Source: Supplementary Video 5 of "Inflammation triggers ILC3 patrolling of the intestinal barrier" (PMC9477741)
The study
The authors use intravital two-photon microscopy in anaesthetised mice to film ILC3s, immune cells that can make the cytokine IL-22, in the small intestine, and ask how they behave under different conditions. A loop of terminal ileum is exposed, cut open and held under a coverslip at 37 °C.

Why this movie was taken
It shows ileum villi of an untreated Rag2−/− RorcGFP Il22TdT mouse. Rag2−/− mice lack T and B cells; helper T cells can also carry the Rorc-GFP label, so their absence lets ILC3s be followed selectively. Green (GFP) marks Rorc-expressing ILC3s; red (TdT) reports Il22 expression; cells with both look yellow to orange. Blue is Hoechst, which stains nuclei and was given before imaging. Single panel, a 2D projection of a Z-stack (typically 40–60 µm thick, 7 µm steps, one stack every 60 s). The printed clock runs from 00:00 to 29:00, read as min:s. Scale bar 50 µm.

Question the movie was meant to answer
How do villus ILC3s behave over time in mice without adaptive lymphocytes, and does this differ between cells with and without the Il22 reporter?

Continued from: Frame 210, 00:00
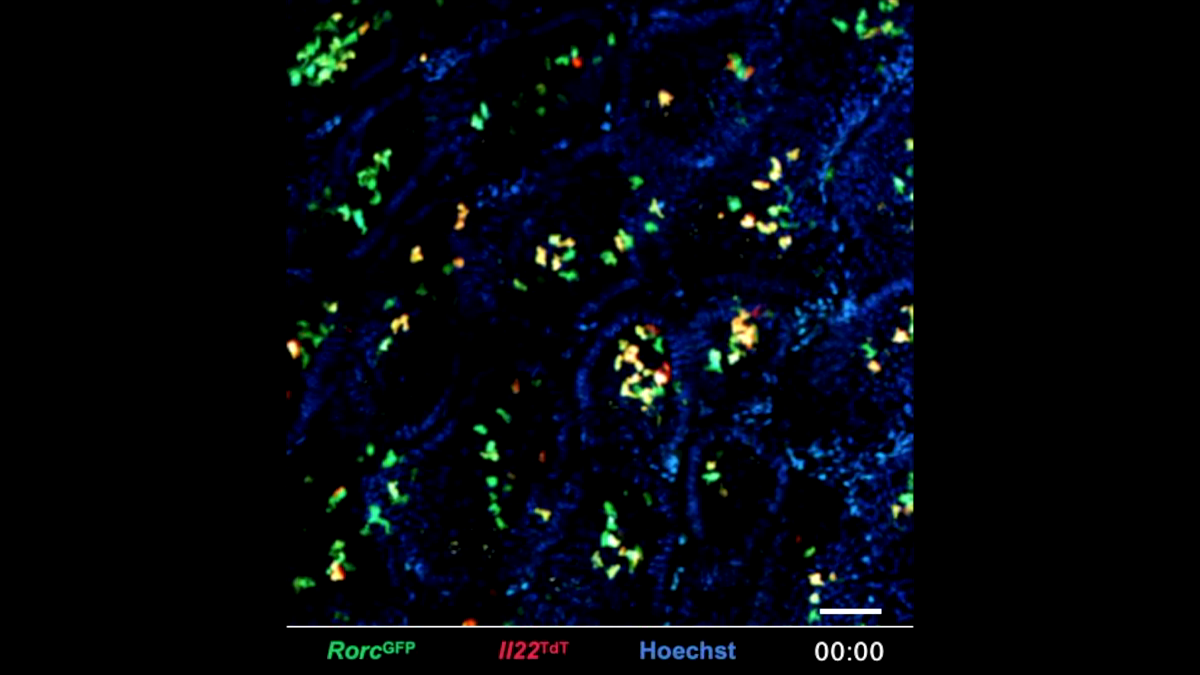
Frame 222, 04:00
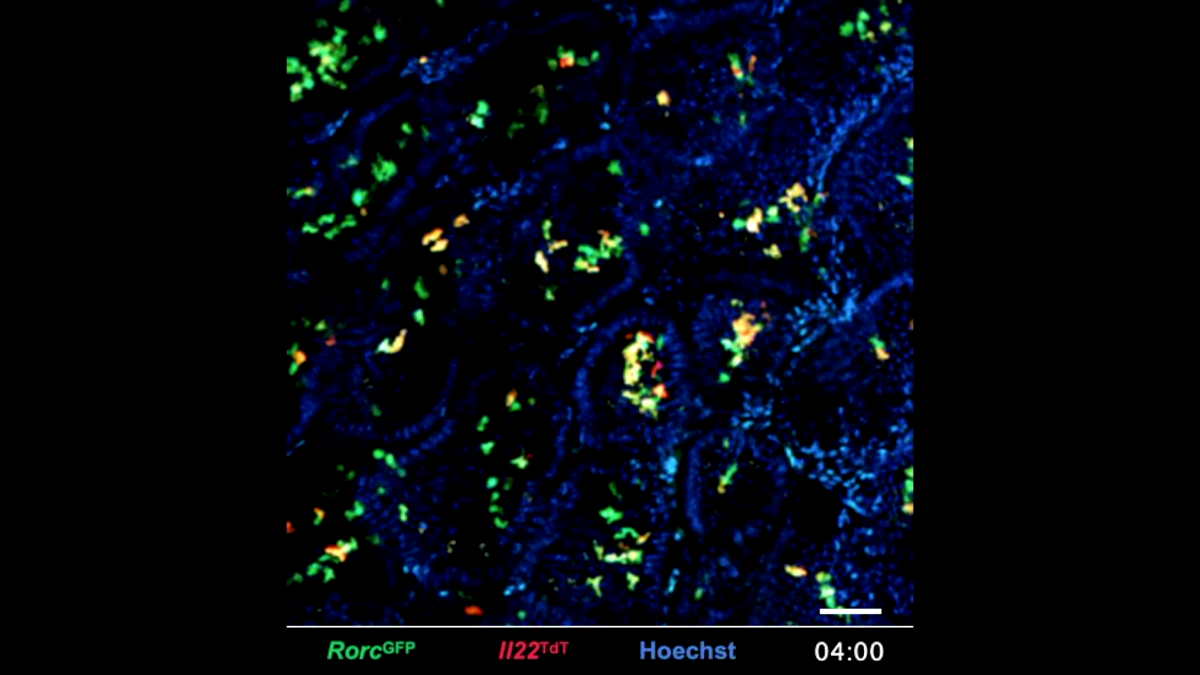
The ILC3s repeat their opening regrouping because the recording has restarted. This is the same behaviour seen again, not independent support, but following it minute by minute refines the earlier account. As the ring above and left of the central villus opens, a double-positive cell and its GFP-only neighbours appear to leave together and reach the adjacent group between 03:00 and 04:00. The double-positive cell covers about 25 µm in four minutes, at roughly 5–11 µm per minute and fastest at the start, while another at the ring's outer side barely moves. Reporter-positive cells in one neighbourhood therefore differ in motility, and cells of both reporter classes can take the same route, probably following a shared cue or tissue path.

In the central villus, a mixed TdT-bright and double-positive patch beside the epithelium resolves by 02:00 into two cells, supporting overlap over changing Il22 expression. Farther left, two double-positive cells come together by 03:00, so the pair that later separates was itself newly formed.

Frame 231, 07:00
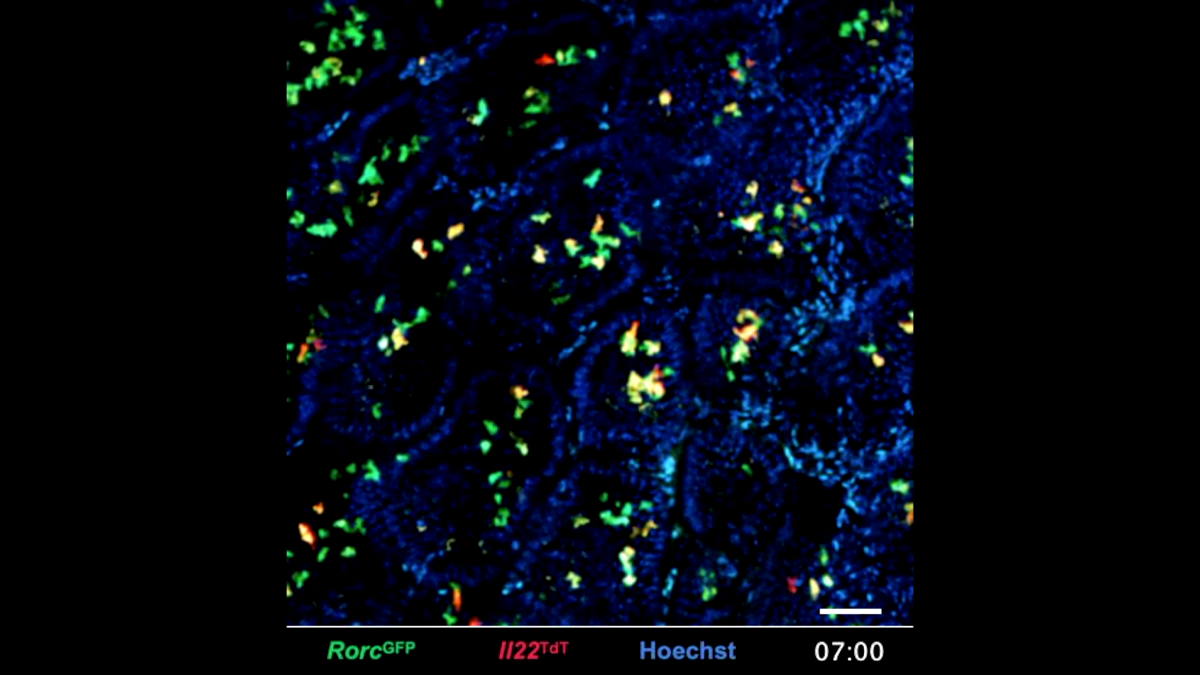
The ILC3s migrate in bursts. This is still the replayed recording, so it adds timing and no new evidence. The lone GFP-only cell above the central villus advances about 2 µm, then 5 µm, then 6 µm in successive minutes as it elongates, so its average of 4 µm per minute hides an acceleration. The TdT-bright cell near the top barely shifts until 05:00, then moves roughly 15 µm in two minutes, so both reporter classes alternate slow and fast phases. Such bursts fit repeated protrusion and rear contraction, probably with stops to sample neighbours.

In the central villus, the gap opens mainly between 05:00 and 06:00 and is complete by 07:00. To its left, the adjoining double-positive cells part by 05:00 and a GFP-only cell brightens between them, probably rising from another depth. Two GFP-only cells below merge into a chain that reaches the double-positive pair by 07:00. The paler member of that pair overlaps Hoechst signal but carries more TdT signal than GFP-only cells do, so it is probably weakly Il22 reporter-positive.

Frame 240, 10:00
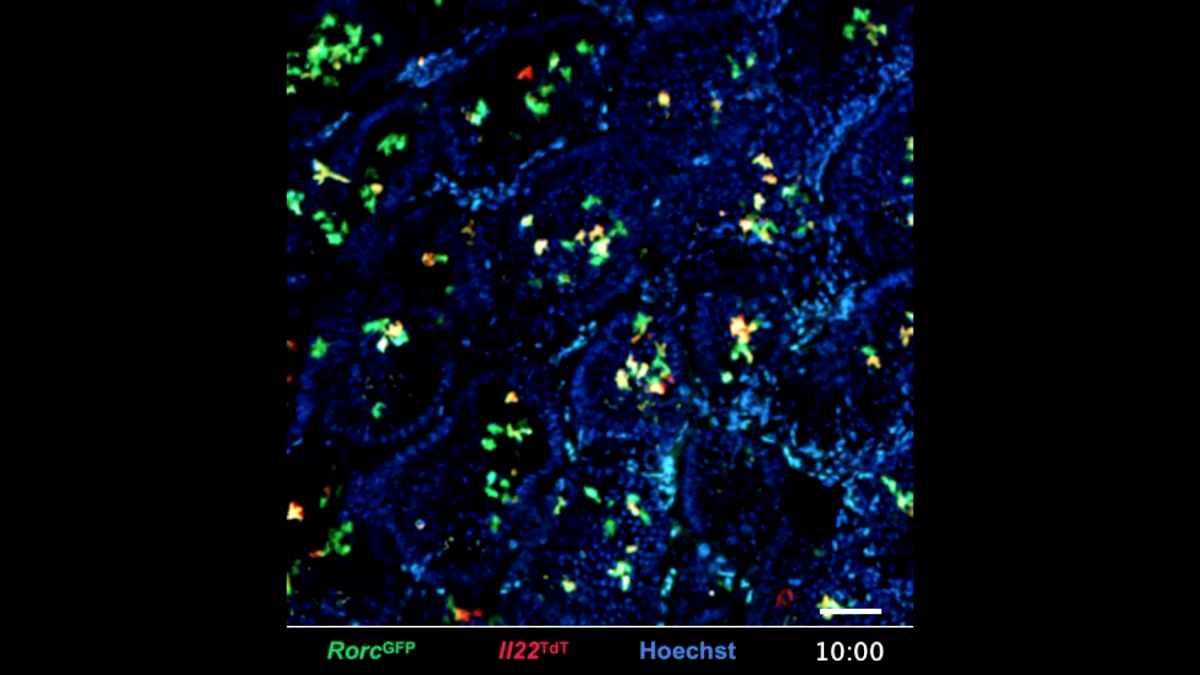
The ILC3s join and separate within a minute or two, still in the replayed recording, so this refines timing and adds no independent evidence. Near the upper left, the GFP-only chain linked at 08:00 has already split by 09:00, so such contacts last a minute or so. The lower GFP-only cell slides up to about 20 µm to a nearly stationary double-positive cell, while the upper group compacts.

The weakly TdT-positive cell beside them elongates by 08:00, then appears to fork and spans about 30 µm by 10:00; competing actin-driven protrusions or a second cell lying across it would both look like this. In the left villus, GFP-only cells close around the pair mainly between 08:00 and 09:00.

The double-positive cell left of the central group fades chiefly in the last minute, just as more Hoechst-stained nuclei come into view nearby. Tissue shifting in depth could therefore explain the loss as well as crawling, and changing Il22 expression remains unlikely.

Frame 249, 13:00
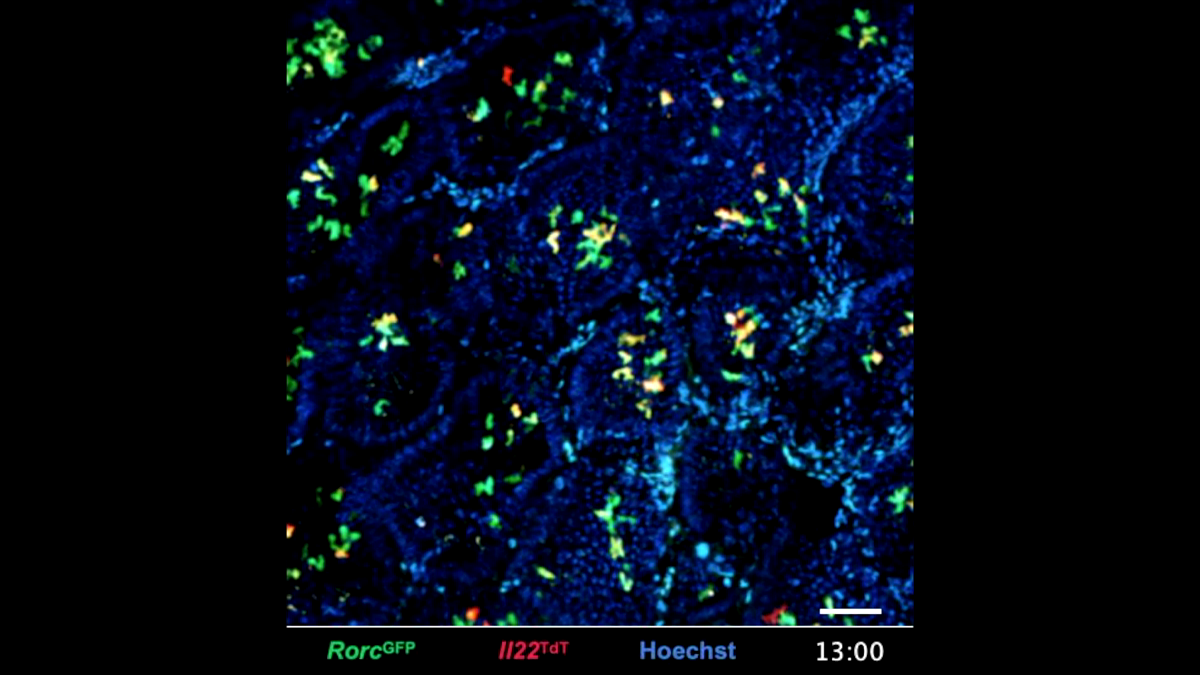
The ILC3s keep switching between crawling and reshaping in place, still within the replayed recording. The GFP-only cell right of the central villus stretches to about 20 µm by 12:00 and pivots by 13:00, yet its centre shifts only a few micrometres. Active protrusion therefore need not carry a cell forward at once; this one may be probing or preparing a step. In the central villus, the double-positive crescent lasts about a minute, so a shared path can align cells only briefly.

In the upper right, a compact mixed group spreads after 11:00, as a double-positive cell elongates and shifts about 12 µm away from GFP-only neighbours. Below the central villus, GFP-only and double-positive cells instead appear to gather into a column by 12:00 that is already loosening at 13:00, so no tissue-wide signal seems to synchronise them.

The forked TdT-positive shape in the upper left resolves into two bodies, which favours overlapping cells over one branching cell.

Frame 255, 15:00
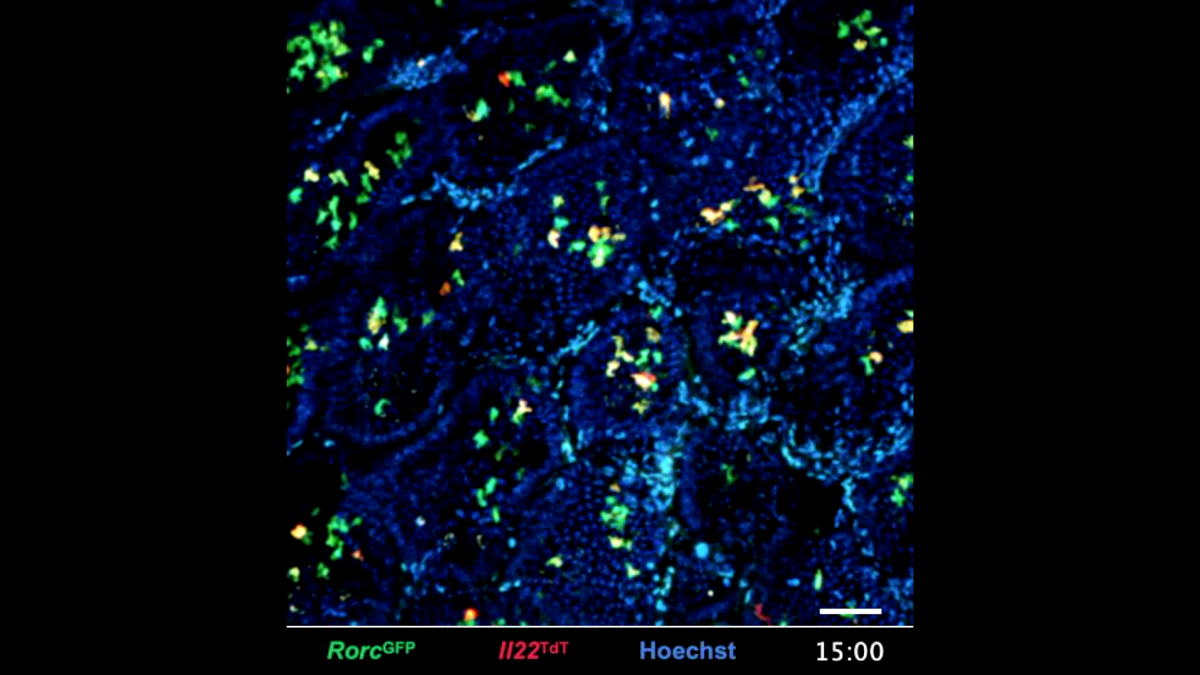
The ILC3s complete several crawl cycles here, still in the replayed recording, so this refines timing without adding independent evidence. The GFP-only cell right of the central villus, which earlier stretched and pivoted almost in place, now shifts roughly 13 µm in the direction of its long axis. Its stretching therefore probably prepared a step.

In the left villus, the gathering loosens mainly by 14:00, when one GFP-only cell departs; the one farther out brightens nearly in place. The pale cell at the base stays put while the double-positive cell above it lengthens.

The weakly TdT-positive cell slips past its GFP-only neighbour by 14:00, then brightens with little further travel, more likely from a depth change than from new Il22 expression. The TdT-bright cell near the top has already rounded up by 14:00, while its GFP-only neighbour keeps approaching until 15:00.

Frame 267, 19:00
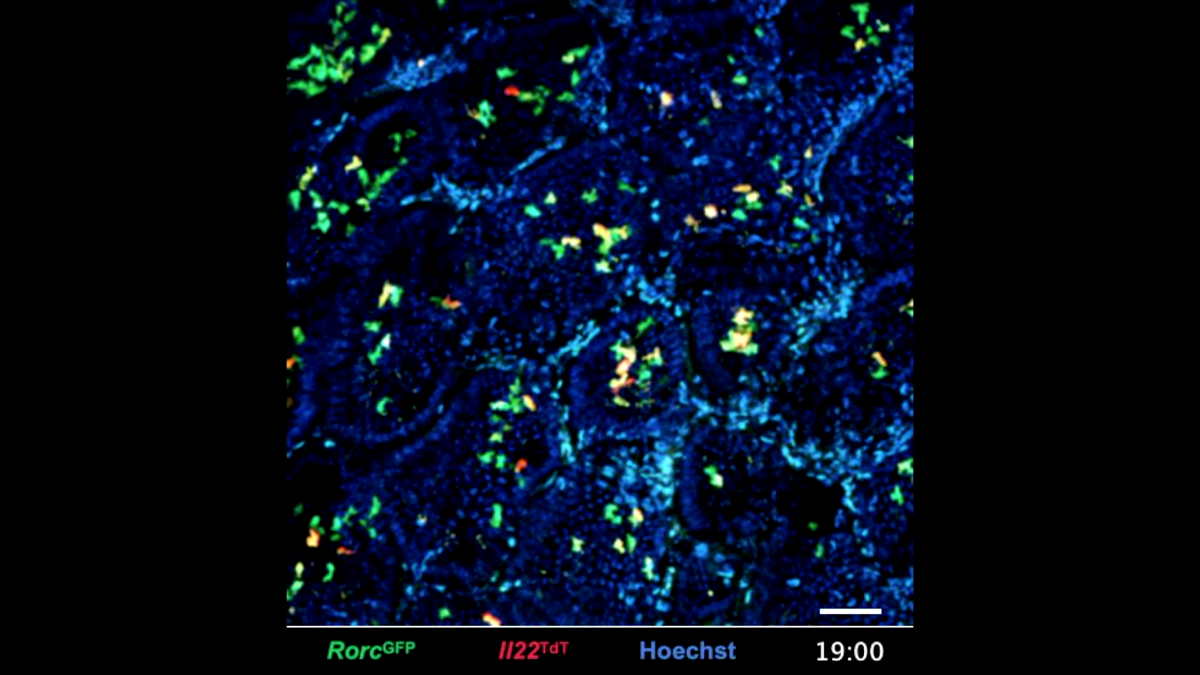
The ILC3s change partners by moving past one another, still in the replayed recording, so this refines timing and adds no independent evidence. In the upper-middle cluster, a GFP-only cell and a double-positive cell appear to swap sides, shifting roughly 15–19 and 13 µm in opposite directions. That argues against tissue drift and shows that neighbours can follow different paths or cues.

In the left villus, the GFP-only cell stretches toward the weakly TdT-positive cell by 18:00, and its body then advances about 12 µm to lie beside it, fitting protrusion followed by rear retraction. The TdT-positive cell makes most of its own shift before 18:00, so the meeting takes movement by both reporter classes.

The central column assembles mainly between 16:00 and 17:00. The TdT-bright cell left of that villus appears just as abruptly, then moves little, more consistent with a depth change than with new Il22 expression.

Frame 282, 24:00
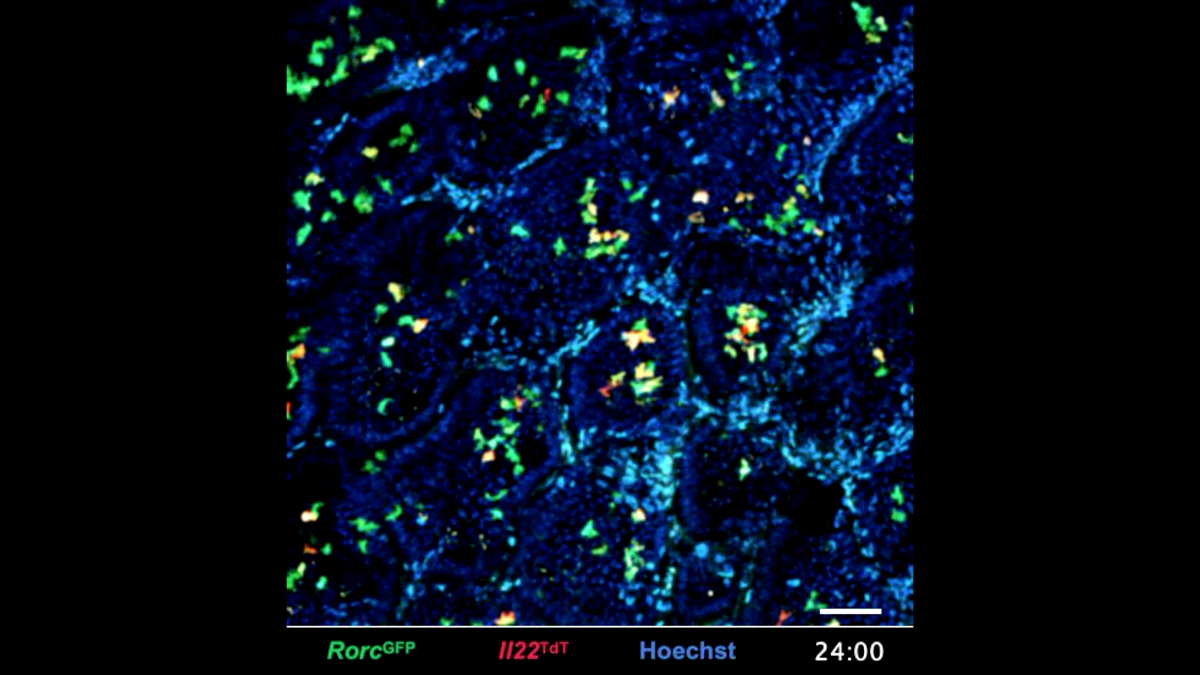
The ILC3s show contrasting motility side by side, still in the replayed recording, so this adds detail but no independent evidence. In the left villus, a TdT-positive cell crawls about 30 µm back toward GFP-only neighbours, averaging 6 µm per minute, while the pale cell and GFP-only crescent below stay put. Its GFP share rises as it brightens, so its earlier low-GFP look came at least partly from lying deep. The TdT-bright cell that had surfaced between the left and central villi now also crawls, at about 9 µm per minute until 23:00, to reach GFP-only cells. In the central villus, a TdT-bright cell at the lower margin jumps about 12 µm in the first minute, then barely moves as the column beside it opens and separates into two groups. Local confinement or adhesion could hold it, but neither is visible.

In the upper-middle cluster, a double-positive cell separates from the lower group by 23:00 and lines up with GFP-only cells by 24:00.

Below the right-hand cluster, the stretching bright cell and its dimmer GFP-only neighbour end up moving apart, so neighbours again take different paths.

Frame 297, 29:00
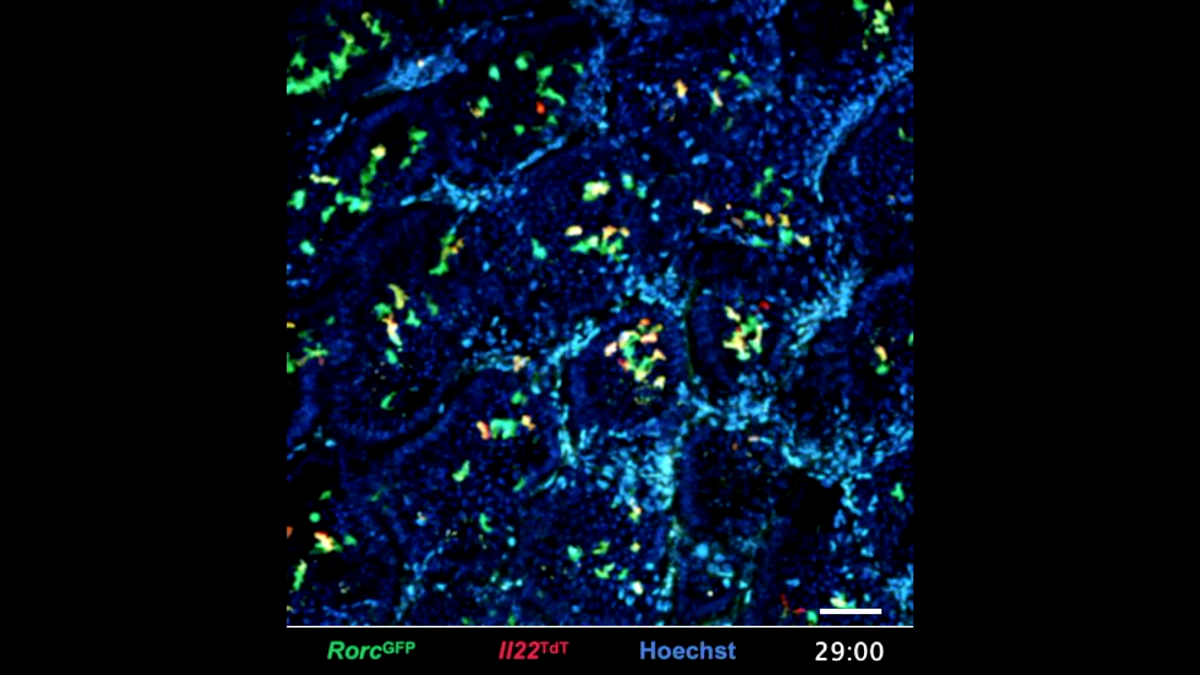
The ILC3s converge and pause around a shared spot, still in the replayed recording, so this adds detail but no independent evidence. In the villus below and left of the central one, a double-positive cell stretches, advances about 17 µm to the GFP-only knot by 26:00, then slows beside it. The double-positive cell on the other side shifts roughly 10–12 µm per minute between 25:00 and 27:00, nearly stops, then edges toward the knot by 29:00. A local cue could slow both reporter classes here, though none is labelled and a pause of two minutes is ordinary elsewhere. A mainly GFP cell beside the second double-positive cell goes the opposite way after 26:00, so not every neighbour responds.

In the left villus, a double-positive cell crosses the group at about 8 µm per minute along its path, ending among cells near the pale one, while the GFP-only crescent stays put. Near the top, the rounded double-positive cell that had barely moved for over 20 minutes crawls about 11 µm, its body following the process it had extended. The TdT-positive cell between villi brightens nearly in place from 26:00, again favouring a depth change over new Il22 expression.

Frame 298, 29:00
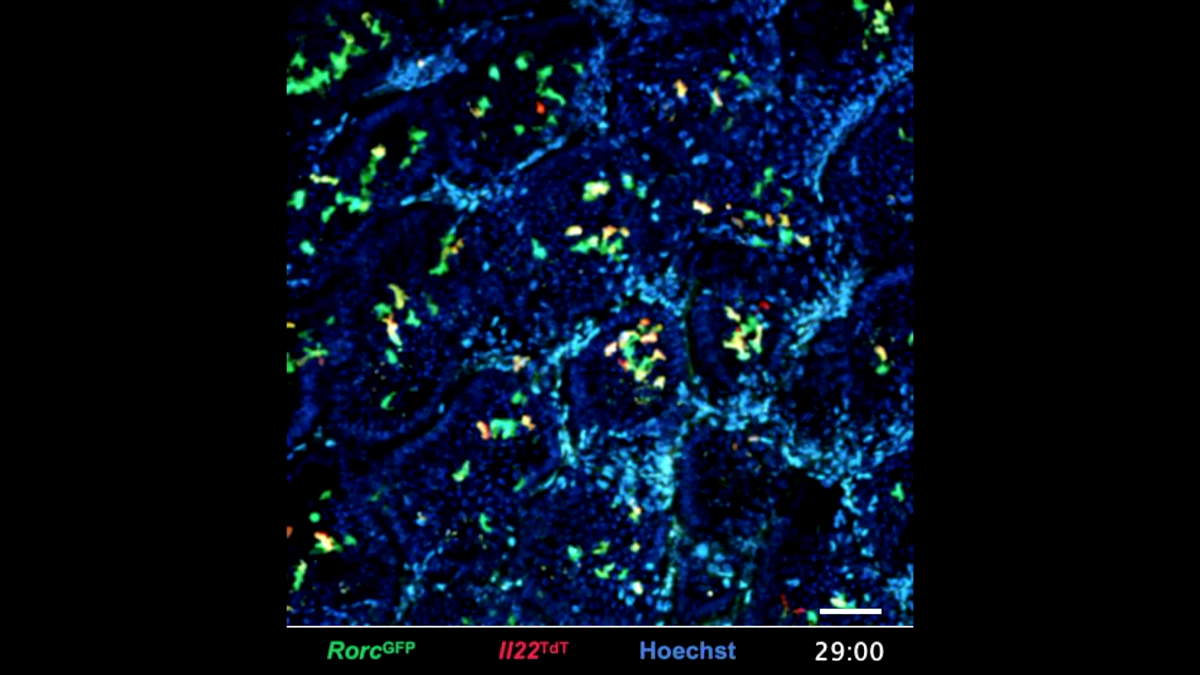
The ILC3s have not visibly changed: every cell keeps its place and shape and the clock stays at 29:00, so this is the held last frame of the recording. The stillness is not biological arrest, because cells that crawl at several micrometres per minute would not all stop at once, and no new time has passed.

The end point also limits how arrest can be read. The cells beside the GFP-only knot were followed for only a few minutes, and the rounded double-positive cell near the top moved off after more than 20 minutes in place, so a still cell here may simply be one that has not yet restarted. The conclusion stands that ILC3s patrol locally without adaptive lymphocytes, with crawling and pausing in both reporter classes. Over short tracks of well-separated cells, GFP-only and TdT-positive cells advance at the same median pace, about 4.5 and 4.3 µm per minute. The replay added detail but not a second sample, and a small effect of Il22 expression on motility remains possible.

